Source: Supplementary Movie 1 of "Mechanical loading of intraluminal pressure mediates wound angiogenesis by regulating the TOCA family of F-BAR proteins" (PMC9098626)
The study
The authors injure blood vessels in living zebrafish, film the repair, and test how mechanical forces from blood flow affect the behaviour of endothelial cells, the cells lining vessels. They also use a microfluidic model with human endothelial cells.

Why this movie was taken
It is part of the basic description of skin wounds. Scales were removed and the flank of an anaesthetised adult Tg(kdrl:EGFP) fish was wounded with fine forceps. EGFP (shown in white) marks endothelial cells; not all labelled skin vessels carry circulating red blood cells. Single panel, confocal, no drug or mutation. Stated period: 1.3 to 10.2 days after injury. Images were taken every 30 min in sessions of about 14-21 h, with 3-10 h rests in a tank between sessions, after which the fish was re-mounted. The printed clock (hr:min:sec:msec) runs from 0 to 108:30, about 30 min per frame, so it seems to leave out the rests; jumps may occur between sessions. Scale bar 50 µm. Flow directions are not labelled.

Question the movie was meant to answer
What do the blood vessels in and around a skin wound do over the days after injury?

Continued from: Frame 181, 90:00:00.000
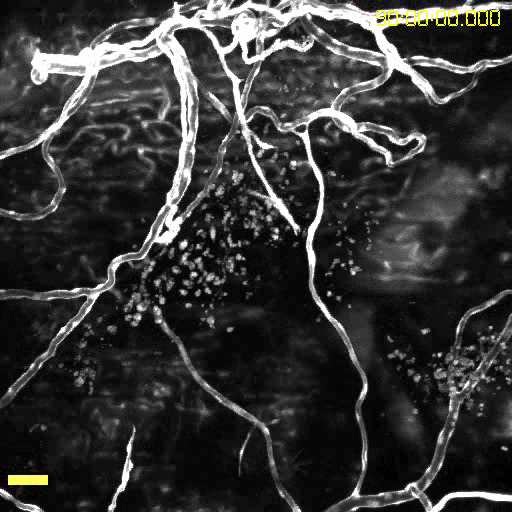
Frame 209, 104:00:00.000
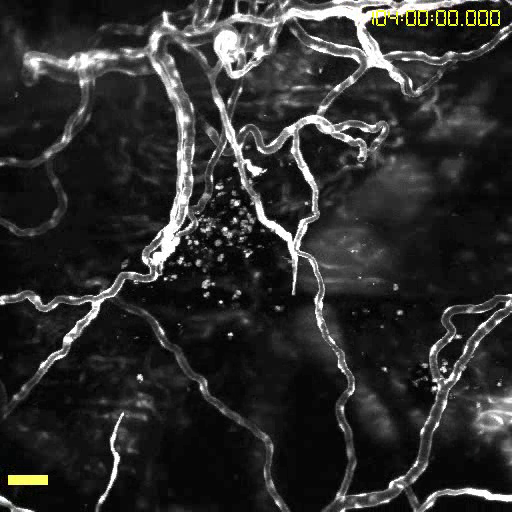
The upper stump's endothelial cells now appear to have made a third connection, joining the long vessel and giving the repaired region another possible route. By 94:30 the stump's tip had bent to run down beside the long vessel; it lengthened slightly until about 97:00, then nearly stopped, with contact still unresolved at 103:00. From 103:30, after a re-mounting that hides unfilmed hours, its thickened stalk meets the long vessel, which is kinked toward it. The kink suggests mechanical attachment rather than simple overlap, while a roughly 50-60 µm spike extends past the join, as though the leading process kept going. An open lumen through the join is unproven.

The long vessel's paired walls, seen along its lower stalk earlier in the session, now continue up to the join and beyond it. Its base has widened from about 5.6 to nearly 9 µm since 101:00, the change expected if connection brought flow or pressure into it, though neither is measured. The lower sprout's through-route is clearly continuous again, so its faint link at 90:00 was masked. The hairpin remnant faded by about 101:00-103:00, and the side branch's last segment, present until 103:00, is gone by 103:30, consistent with completed pruning.

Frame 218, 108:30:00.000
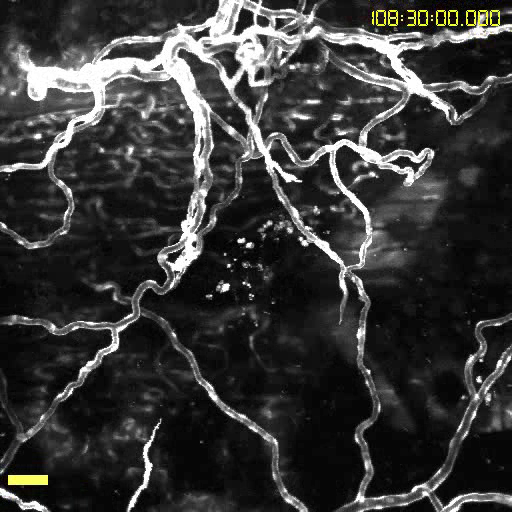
The upper stump's endothelial cells have kept their connection to the long vessel and now seem to be opening a lumen through it. The join barely changed until 108:00. After a re-mounting that probably hides unfilmed hours, the formerly solid, bright stalk shows paired walls along much of its length. Other vessels look brighter in this frame, so dimming alone is a poor explanation. The walls are not clear right at the junction, and perfusion remains unproven.

The spike beyond the join is still roughly 60 µm long but dimmer, so this surplus leading process has not been removed. The bright irregular body beside the stalk is again a short side branch continuous with it. The stump has carried such a spur since at least 51:00, so this is probably a long-lived blind remnant rather than a new sprout or a newly joined cell.

The long vessel and the lower sprout's through-route persist, and the long vessel keeps the wider, paired-walled base it gained by 103:30. The short curled vessel near the through-route may simply have come into focus, as nearby capillaries did. The wound bed is thus bridged by selected connections, with remodelling unfinished. Rounded cells have again thinned after re-mounting.

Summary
Adult skin capillaries are tubes of endothelial cells. When cut, they become blind stumps whose cells can elongate the vessel, probe for partners, fuse and form a lumen. At 0:00 (about 1.3 days after injury) the wound bed held almost no sharp vessel. The left stump had bridged to an upper stump by 4:00, growing almost entirely from one side. The long sprout from below advanced about 140 µm by 15:30, at up to about 20 µm/h, then stalled. The session printed 51:30-55:00 ends in the same picture as 39:00, so it was filmed before 39:00. In that true order the sprout passed the cross-running vessel to the upper margin (51:30-55:00, then 39:00), pulled back about 60 µm (41:00-47:00), regained that length by 55:30, and had joined the upper-margin vessel by 70:00. The lower sprout first touched the repaired vessel at about 23:00, held two routes, then from about 51:00 kept one while the rival branch and the hairpin disappeared. The upper stump lagged, turned toward the long vessel from about 80:30 and had joined it by 103:30. Several joined vessels gained paired walls, suggesting lumens. The movie covers about 214 h but shows 108.5 h; the missing 105 h lie in about eight breaks, which hide some events, and perfusion was never shown.

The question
Over about nine days, cut skin vessels regrow by sprouting and elongation, reconnect with other stumps, sprouts or established vessels, and then remodel. The movie answers this clearly for vessel shape: the gap at 0:00 is bridged by continuous vessels at 108:30, with the left bridge and invading sprouts at 25:30, the long sprout still blind at 69:30, and the upper stump closing in at 85:00. Repair is uneven, since some ends grow early, others late or hardly at all, and tentative contacts and surplus branches are lost. It answers only partly for function: blood flow, flow direction, forces and cell division were not visible, and one fish cannot show what is typical.

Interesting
First, cut ends differed strongly. One side built nearly all of the first bridge, the upper stump lagged for days, and a blind vessel at the lower left never lengthened much. Pressure loading of upstream ends could restrain elongation, but local cues or matrix could too. The difference is clear; its cause is a guess. Labelled red cells would assign flow direction, and blocking or restoring pressure would test it.

Second, connection may have changed the long vessel. Its base narrowed from about 8 to 4-5 µm while it was blind (55:30-69:30) and was nearly 9 µm wide from 103:30, after it had joined. It was also fairly straight at 51:00 but wavy at 108:30. Flow or pressure after fusion might widen and lengthen it, or wound contraction might shorten its path. The widths are clear; mounting could buckle skin, since neighbours also look wavier. Path length should be compared with tissue landmarks and unwounded skin.

Third, redundant branches disappeared. One broke into beads along about 50 µm between 88:30 and 89:00, which favours fragmentation over recoil; the rival branch thinned before it detached, as pruned vessels do in zebrafish embryos, where flow differences between neighbouring branches help complete the loss (PMC3795766). Whether flow or cell death drove it here is unknown. Faster imaging with nuclear, apoptosis and flow markers would tell.

